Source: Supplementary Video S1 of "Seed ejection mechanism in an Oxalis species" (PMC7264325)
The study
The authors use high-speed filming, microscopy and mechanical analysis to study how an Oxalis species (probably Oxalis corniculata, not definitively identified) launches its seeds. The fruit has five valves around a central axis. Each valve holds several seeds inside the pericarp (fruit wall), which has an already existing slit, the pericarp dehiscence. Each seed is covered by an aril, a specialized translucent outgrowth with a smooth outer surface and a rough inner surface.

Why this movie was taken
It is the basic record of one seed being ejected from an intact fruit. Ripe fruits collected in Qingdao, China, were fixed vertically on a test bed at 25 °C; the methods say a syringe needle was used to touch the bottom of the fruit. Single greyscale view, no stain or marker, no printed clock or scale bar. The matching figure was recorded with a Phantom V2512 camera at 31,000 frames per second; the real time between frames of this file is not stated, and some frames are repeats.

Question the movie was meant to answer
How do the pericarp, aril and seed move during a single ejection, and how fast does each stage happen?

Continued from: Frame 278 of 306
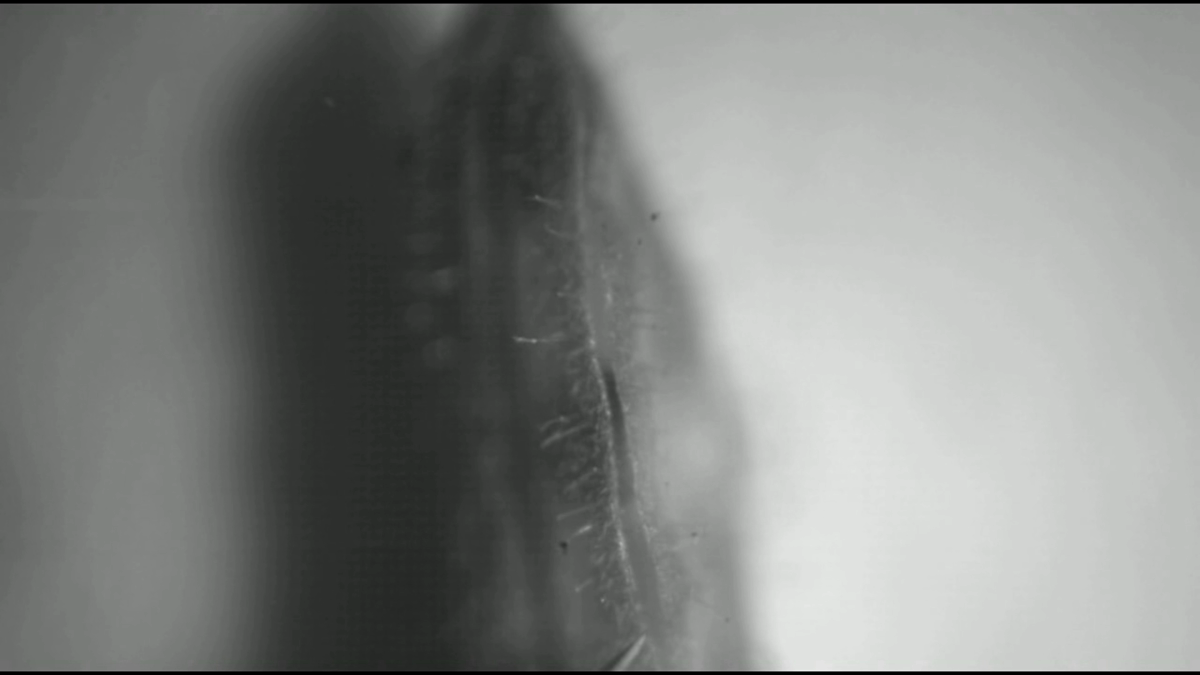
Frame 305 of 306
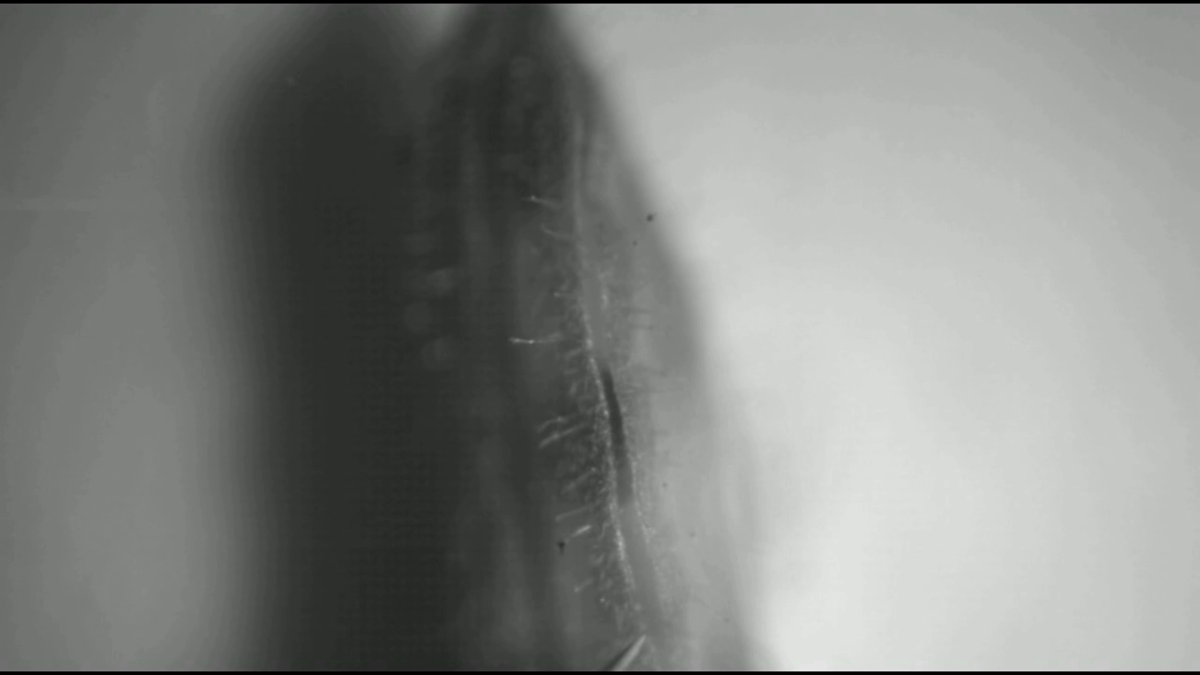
The fired valve is mechanically quiet, with its seam as far closed as it will go in this movie. The return is incomplete at the site that fired: the lips, which before firing met along a fine dark line, now stay apart by about a fifth of a seed length around a smooth grey strip. Below it, the dark slit keeps its width and length. It lies over the unfired neighbour, so it is probably that dark seed seen between slightly parted lips rather than the emptied space. Stretch that has not recovered, or slower recovery than the film covers, could explain the residual gap. In a companion film of one valve firing five seeds, the open slit likewise grows longer with each shot.

Lips, hairs and surface specks shift together very slightly toward the shaded side while the probable needle stays put. This reverses the small drift of the previous interval and supports a slow sway of the whole fruit over further closure.

The spent aril is still in flight: its round pale patch spreads within a few steps into a faint, lengthwise haze that again washes out the valve's outer contour. A curled coat turning from end-on to side-on, far out of focus, explains this. The possible droplet keeps drifting steadily away.

The neighbouring seed shows no bulge. In file frames, then, the aril's most abrupt change took one or two recording intervals while the pericarp took dozens of frames to settle, supporting a fast aril motor and a slower elastic wall. Real speeds need the true frame timing.

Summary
The fruit separates motor from container: the aril drives the seed, while the pericarp yields along its ready-made slit and springs most of the way back. This movie shows only shape changes, but a companion film of an isolated seed shows the aril throwing a seed with no fruit wall present. A review groups *Oxalis acetosella* with fruits squeezed by a drying wall (PMC4959704); here the wall is pushed aside first and closes only after the seed has gone. Times are file frames; most of the firing runs in cycles of six containing one repeated pair and one skipped image.

The capsule stays still through frame 142. From 143 the slit parts at one spot, and by 154–165 the lips are wedged apart around a dark, ridged seed. The seed gains speed from about 161–166. At 166–167 the aril abruptly becomes two lobes, one coarsely granular, probably as eversion completes. The seed coasts and spins from about 170 and is last seen at 178. The lips recoil from about 170–172 and are nearly at rest by 256. The empty aril is pushed out around 191–208, appears free by 219–227, and drifts away toward the camera. The neighbouring aril is uncovered, then re-covered, without visibly firing.

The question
Partly answered. The order is clear: lips pushed open (143–167), seed accelerating (about 161–170), aril reshaping most abruptly (166–167, one or two recorded intervals), seed coasting (170–178), lips recoiling (about 172 until at least 210, with slight settling to 256). The aril's stroke is the fast stage and wall return the slow one.

The seed's step grows from about 8% of its length (165) to 14% (166), about 23% per interval across 166–167, and 26–27% (170–172), then stays near 24% (173–176). It therefore speeds up through the aril's change of shape and then coasts. Its shadow slides well away from the fruit, so it also flies toward the camera and these steps are minimum speeds. If file steps are successive images at 31,000 per second, flight is at least 8 seed lengths per millisecond and the opening takes about 0.65 ms. That timing is not stated for this file, there is no scale bar, and the first aril tear is out of sight.

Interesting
1. The neighbouring aril did not fire although its lip was pulled away and the wall moved (159–183). In a companion film, five seeds of one valve also fire separately, from the sepal end toward the tip, with quiet gaps between. Each aril may have its own threshold or ripeness, spreading dispersal over time. The observation is firm; the meaning is a guess. Test: touch single exposed arils of graded ripeness with a force probe.

2. The empty aril leaves later than its seed, apparently levered out as the lips close (191–227), and pale coats also fly off after each shot in the five-seed film. This could clear the exit for the next seed. In the isolated-seed film the spent aril stays put, which fits a role for the lips, although the holder may have kept it. Leftover aril momentum could also contribute. Test: film from two angles with the lips held open.

3. The seam does not fully reclose where the seed came out: the lips stay about a fifth of a seed length apart, whereas they met in a fine line before firing. The dark slit at the end lies over the unfired neighbour, so an emptied space is not needed to explain it. In the five-seed film the slit lengthens with each shot. The wall may keep some stretch after each launch; the cause is uncertain. Test: measure slit shape and stiffness over successive firings, and again after minutes of rest.

